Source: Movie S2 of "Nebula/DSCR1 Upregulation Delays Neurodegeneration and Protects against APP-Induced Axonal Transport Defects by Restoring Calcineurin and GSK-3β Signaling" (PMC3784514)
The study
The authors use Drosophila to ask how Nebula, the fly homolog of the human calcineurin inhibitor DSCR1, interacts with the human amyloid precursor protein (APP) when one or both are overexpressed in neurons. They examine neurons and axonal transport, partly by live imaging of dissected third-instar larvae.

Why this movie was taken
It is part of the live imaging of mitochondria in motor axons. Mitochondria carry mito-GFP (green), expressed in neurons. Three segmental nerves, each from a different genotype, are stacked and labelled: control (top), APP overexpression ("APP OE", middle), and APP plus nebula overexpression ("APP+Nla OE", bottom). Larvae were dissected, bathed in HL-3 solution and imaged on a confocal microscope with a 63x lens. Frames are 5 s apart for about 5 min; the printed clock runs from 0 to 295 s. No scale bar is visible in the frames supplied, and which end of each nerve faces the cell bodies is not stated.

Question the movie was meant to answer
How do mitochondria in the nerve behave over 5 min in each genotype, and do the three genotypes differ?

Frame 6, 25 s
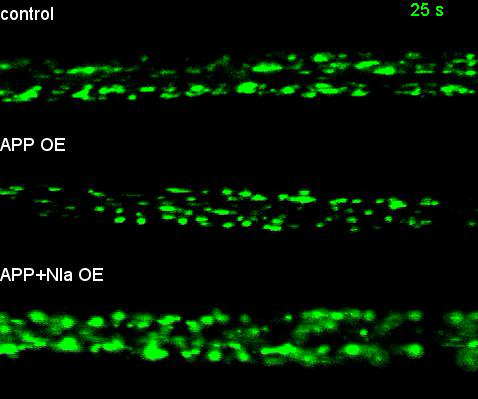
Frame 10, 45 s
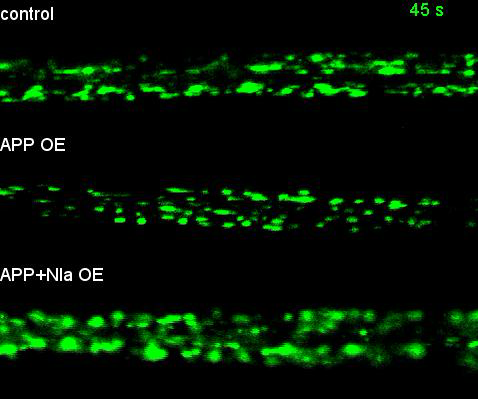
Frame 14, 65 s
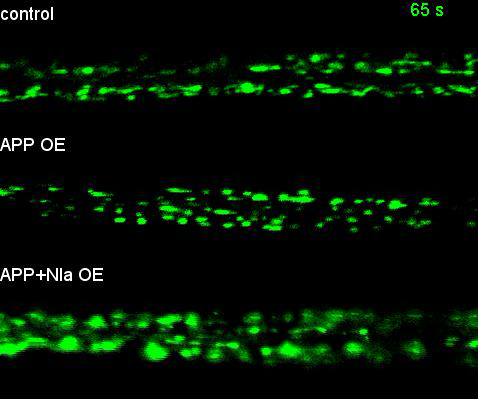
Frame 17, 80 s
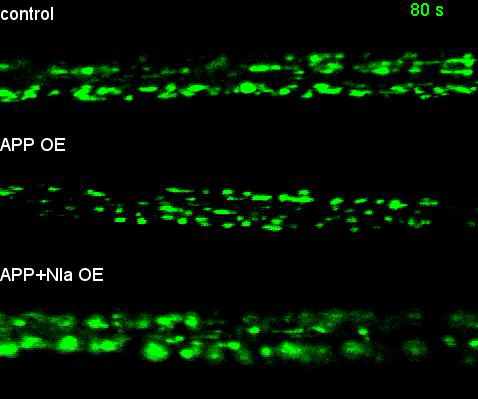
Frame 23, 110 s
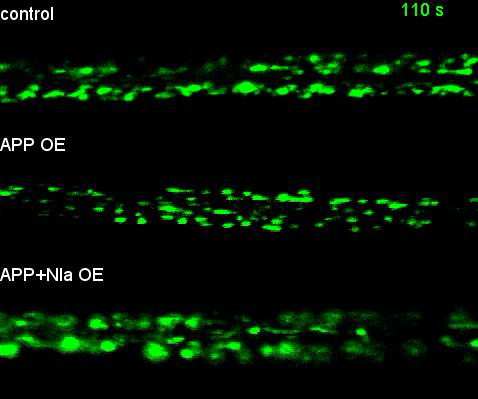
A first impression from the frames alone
The few long APP runs may be about as fast as a control run, so recruitment could differ more than speed. Seen: the control rod covers roughly 10% of the imaged length between 25 and 65 s, about 0.25% per second. The APP traveller covers roughly 17% from about 115 to 175 s, about 0.28% per second and including time near parked bodies. These are eye estimates of one run each. The earlier summary called APP runs slow, which this comparison weakens for the longest run; other APP movers do take short, slow steps. Inference: in this pair the clearest APP difference is how few mitochondria become mobile, which would point to anchoring, motor attachment or release rather than motor speed. This assumes a shared spatial scale and cannot compare matching directions, because nerve orientation is unknown.

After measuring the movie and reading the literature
One APP run matches control; speed question open
In one fly nerve overexpressing APP, far fewer mitochondria move than in the control nerve yet one travels just as fast; the paper already reports fewer movers and lower average speed with APP, and this single movie cannot show whether speed between pauses is preserved.

Mitochondria in fly motor axons mostly sit still while a minority run along the nerve. The first reader noticed that one long run in the APP-overexpressing nerve looked as fast as a control run, and suggested that APP limits how many mitochondria start moving more than how fast they go.

What could not be tested comes first. The movie holds one nerve per genotype, the only other movie shows crawling larvae, and nothing here tests mechanism.

The pair is real. The control rod moves at 1.20 px/s and the APP traveller at 1.17 px/s, 0.251 and 0.245% of image width per second (seen). The shared scale holds: kymographs made from this movie reproduce the published control and APP panels by eye (a check against), giving about 0.18 um/px and 0.21-0.22 um/s. Figure colours also give direction. The control run is anterograde and the APP run retrograde, so this is one run against one, in opposite directions. The APP run lies almost wholly outside the published kymograph.

The recruitment part stands for this pair: 219 moving segments in control, 26 with APP, although synthetic movers are found as easily or more easily in the APP nerve.

Speed is not settled here. Four of five APP tracks average about 0.10 um/s or less, against a control median of 0.20 over 13 tracks (p=0.046). But that difference loses significance when one mostly parked track is dropped (p=0.13), when only leftward tracks are compared (4 against 4, p=0.20), or when each track's fastest 35 s is used (0.21 against 0.13, p=0.20). Automatic leftward segments are equally fast (0.145 and 0.154 um/s). The longest APP run varies between 0.05 and 0.14 um/s, so it shows neither steady slow running nor normal speed. These small samples exclude neither view.

The paper answers the broader question with at least six experiments per genotype. APP roughly halves the moving fraction and lowers average speed from about 0.27-0.29 to 0.175 um/s in both directions (Fig 7B and C; text). Speeds average more than 50 s and may include pauses. Weaker cargo-motor interaction is already the authors' proposal, shown for synaptotagmin (Fig 10C), not mitochondria. Amyloid-beta oligomers give the same double defect in cultured neurons; paraquat studies in larval nerves show the run-and-pause analysis needed.

I conclude that the observation is correct, fewer movers with APP is already published, and preserved run speed is possible but unproven, at about one in five.

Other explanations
1) APP changes only recruitment, with neither run speed nor pausing altered. For: the matched pair; equal leftward segment speed. Against: Fig 7C; 4 of 5 APP tracks slow on average. About 10%.
2) APP reduces recruitment and adds pauses while run speed between pauses is kept. For: hop-and-stop tracks (48% and 91% of 20-s windows below 0.05 um/s); a rightward APP mover at about 0.20 um/s for 35 s, 0.09 overall; best 35-s windows not significantly different. Against: those best windows still have a lower APP median (0.13 vs 0.21), and the longest leftward run never exceeds about 0.14 um/s in the stretches measured. About 25%.
3) Different magnification. Against: one stated zoom and matching published kymographs. Under 3%.
4) Selection and direction: one run each, and opposite directions (control anterograde, APP retrograde by Fig 7A colours). This is a shown limitation and is enough to explain the pair.

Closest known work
PMC3784514 (source, opened): nearest. Same nerves; already reports fewer movers and slower average speed with APP, and proposes impaired cargo-motor interaction. Left over: only whether speed between pauses is preserved, which is not shown here.
PMC4989350 (opened): amyloid-beta oligomers on cultured hippocampal neurons lower both the number and speed of moving mitochondria (about half); GSK3beta-dependent. Differs: acute peptide, culture.
PMC5436889 (opened): larval nerves under paraquat, with flux, velocity, duty cycle, run length and stationary fraction separated; velocity falls and stationary fraction rises. Same analysis as wanted, no APP.
PMC3215736 (opened): GSK3beta overexpression raises the moving fraction without changing velocity or run length; shows the two can separate. Opposite sign.
PMC10288942 (opened, review): GSK3beta phosphorylation of kinesin-1 S314 halts motility without detaching the motor from microtubules.

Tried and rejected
Drift or repeated frames as the cause: rejected. Poor detection in APP: rejected by injection. The faint leftward rod at the APP left end as the reader's traveller: rejected on position and speed. My first draft called that rod a steady slow run that argues against preserved speed; direct centroids show uneven speed, so the claim is withdrawn. My first draft also treated the hand-track speed difference as firm; sensitivity checks removed its significance. First automatic path for the APP run (1.22 px/s) replaced by centroids (1.17 px/s). APP+Nla not tracked: mean intensity falls from 40.5 to 24.5 and it looks defocused.

